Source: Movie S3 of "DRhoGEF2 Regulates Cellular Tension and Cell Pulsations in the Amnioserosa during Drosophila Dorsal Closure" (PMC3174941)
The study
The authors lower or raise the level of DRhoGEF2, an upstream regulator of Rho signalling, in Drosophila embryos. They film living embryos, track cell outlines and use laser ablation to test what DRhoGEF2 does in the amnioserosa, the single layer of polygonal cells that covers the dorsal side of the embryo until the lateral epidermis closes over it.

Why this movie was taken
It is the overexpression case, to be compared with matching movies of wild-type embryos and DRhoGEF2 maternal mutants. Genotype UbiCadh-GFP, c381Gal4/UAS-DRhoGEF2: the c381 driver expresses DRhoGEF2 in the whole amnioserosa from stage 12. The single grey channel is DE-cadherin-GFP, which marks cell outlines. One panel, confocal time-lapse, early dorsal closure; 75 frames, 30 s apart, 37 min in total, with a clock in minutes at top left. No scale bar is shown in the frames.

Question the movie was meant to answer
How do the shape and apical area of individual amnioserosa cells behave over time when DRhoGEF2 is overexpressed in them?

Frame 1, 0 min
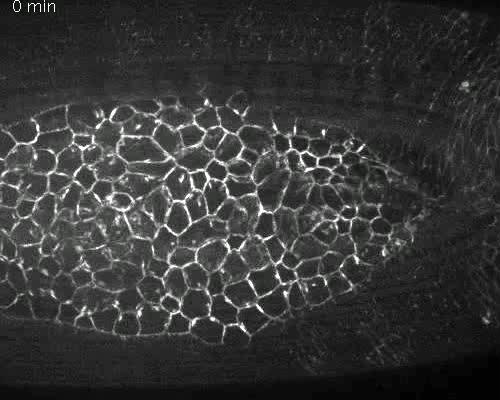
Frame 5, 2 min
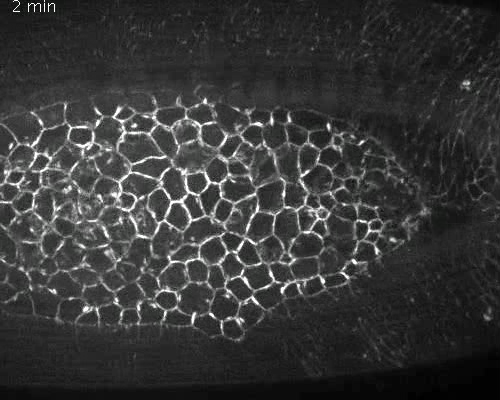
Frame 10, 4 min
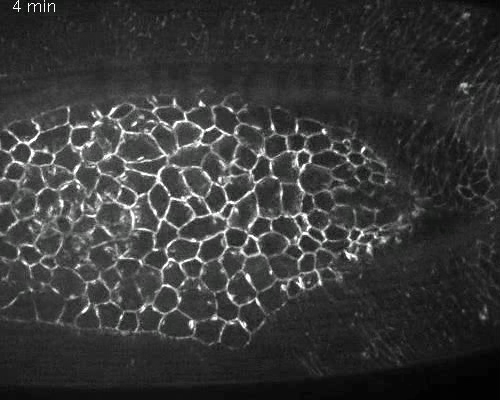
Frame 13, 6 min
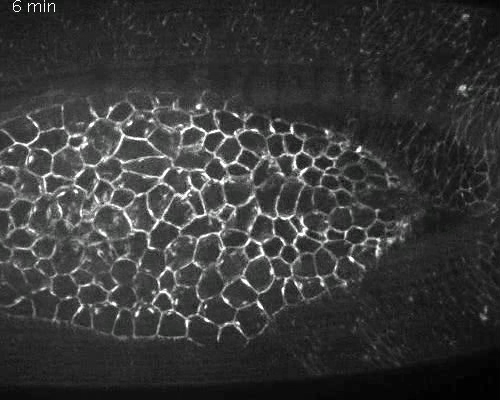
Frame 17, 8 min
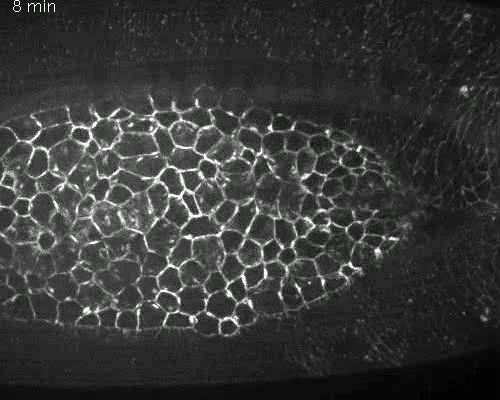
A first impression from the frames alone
Deeper pulses produce no ratchet: contraction is uncoupled from net constriction. The frames show repeated deep contraction followed by reopening. The notes' tracking gives about 40% area loss per contraction and a median final area of 1.03 times the start, against about 30% and 0.78 in the matching wild-type movie. Raising a Rho activator would naively be expected to speed constriction. Inference: DRhoGEF2 may set pulse amplitude (medial force) while a separate step holds the gain. An earlier stage for this embryo is a serious alternative.

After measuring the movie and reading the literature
Deep cell pulses, but no proven lost ratchet
Amnioserosa cells with extra DRhoGEF2 pulse about 1.6 times more deeply than normal and end 37 minutes about as large as they began, but central cells of the normal embryo do not shrink then either; only the normal cells near the closing corner shrink, and embryo age could explain that difference.

First, what could not be tested: there is one embryo per genotype at this speed, no independent stage landmark, and S3 is not followed to closure. Cause is therefore open.

Seen: in the embryo that overexpresses DRhoGEF2, amnioserosa cells lose a median 42% of their area per contraction (306 contractions, 129 tracks), against 25% in wild type and 21% in the mutant; wild type resampled to the same pixel size still gives 24%. Pooled area over 37 minutes changes x0.97 (0.90-1.05) in overexpression and x0.74 (0.58-0.92) in wild type. A decline of that size imposed on the overexpression traces is recovered. The observation stands.

The proposed uncoupling is not supported, because the comparison mixes regions. Interior cells are flat in both: 53 of 95 overexpression cells and 20 of 36 wild-type cells have a downward trend, with net rates of -0.5 and +0.3% per 10 minutes. They also keep the same area per pulse (-0.016 against -0.013, 53 and 19 cells, p=0.80). Interior wild-type cells with shallower pulses are no better ratcheted. The mutant, shallowest of all, is flat overall too.

Against my reading: beside the canthus, 13 of 13 wild-type cells shrink (-21.5% per 10 minutes) but only 21 of 34 overexpression cells do (-4.1%, interval including zero). Residuals there are -0.152 (7 cells) and +0.018 (16 cells), and over all cells the difference reaches p=0.036. A later wild-type stage, zipping, or oblique view could produce this; so could poor retention. In S6 the overexpression tissue holds its width for about 80 minutes while wild-type S4 narrows, which suggests genuine delay, not just an early frame window.

Deep pulses with flat area repeat in S9, the one other overexpression movie where cells could be tracked (26 tracks). Later constriction does happen: Figure 3C narrows to about a third by 240 minutes, by eye. The paper reports slower closure, says the ratchet seems intact, and plots deeper relative pulses in Figure 4D. It does not measure area kept per pulse.

The nearest known result is Fischer 2014 (PMC3997421): more myosin phosphorylation gives smaller, stiffer cells that contract more slowly. Machado 2015 (PMC4656187) describes oscillation without net contraction in early closure. What is left as new is an unreplicated contrast near the canthus. I commit to an ordinary early plateau, probably with the known delay; a true ratchet defect is unlikely but not excluded.

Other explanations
1. Real delay from higher contractility and a stiffer tissue (about 60%, can coexist with the best explanation). For: source reports slower closure and a more solid-like tissue; raised myosin phosphorylation gives small cells that contract more slowly (PMC3997421); S6 plateau. Against: one long embryo, imprecise stage; Figure 3C narrows from 0 to 120 min while WT in Figure 3A does not obviously (about 200 and 210 px by eye, tilted view).
2. True loss of the per-pulse ratchet (about 15%). For: the canthus contrast and the all-cell p=0.036. Against: no difference in interior cells (53 against 19); later narrowing in Figure 3C. Canthus n is 16 against 7 cells in one embryo each, and shrinkage there may come from zipping or tilt rather than from the cells' own ratchet.
3. Cells near a small-size limit (about 25%, may coexist). For: median 515 against 1593 px; equal cell number and early constriction in the source. Against: they still lose 42% per pulse and the tissue narrows later.
4. Segmentation or pixel-size artefact (below 5%): downsampled WT 24% and the positive control speak against it.
5. Curved-surface foreshortening exaggerating the WT canthus decline (about 20% as a contributor, untested): the WT embryo is viewed obliquely.

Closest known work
Nearest: PMC3997421 (Fischer 2014, passages opened): ctMLCK amnioserosa cells are about 50% smaller and more solid-like and, 'contrary to intuition', contract more slowly than WT from 40 min on. Same paradox of more contractility without faster constriction; differs in perturbation (myosin phosphorylation, not DRhoGEF2) and uses five embryos per genotype.
PMC4656187 (Machado 2015, passages opened): area oscillations without net contraction in early closure; ctMLCK cells constrict early but at a lower rate. Same plateau; no DRhoGEF2.
PMC3174941 (source, opened): same embryo type, deeper relative pulses, delayed closure; no residual per pulse.
PMC4445457 (Xie and Martin 2015, passages opened): ratcheted and unratcheted pulses in ventral furrow; same concept, other tissue.
Not opened, search hits only: PMC7403717, PMC5589913, PMC10081768.
What is left as new: only the unreplicated canthus contrast with DRhoGEF2 overexpression.

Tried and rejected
Texture mask of the whole tissue: failed visibly. Edge widths in the left S6 columns: jumped between 80 and 140 px, not used. Depth against net slope across cells: S3 rho -0.20, p=0.10; WT -0.25, p=0.20; mutant +0.46, p=0.04 (deeper-pulsing mutant cells shrink less; uncorrected): no consistent relation. Depth against residual: S3 -0.32 forward and -0.32 time-reversed, WT -0.43 and -0.40, so regression to the mean (mutant -0.10 and -0.42, not matched, few pulses). Mutant is not flat throughout: +3.5% per 10 min early, -3.6% late. In the first version I said that interior cells do not differ in residual before testing it; a check now tests it, and also exposes the canthus contrast. 'Repeats in 5 of 5 movies' was too wide and is withdrawn. S7 not opened, so S9 has no matched control.

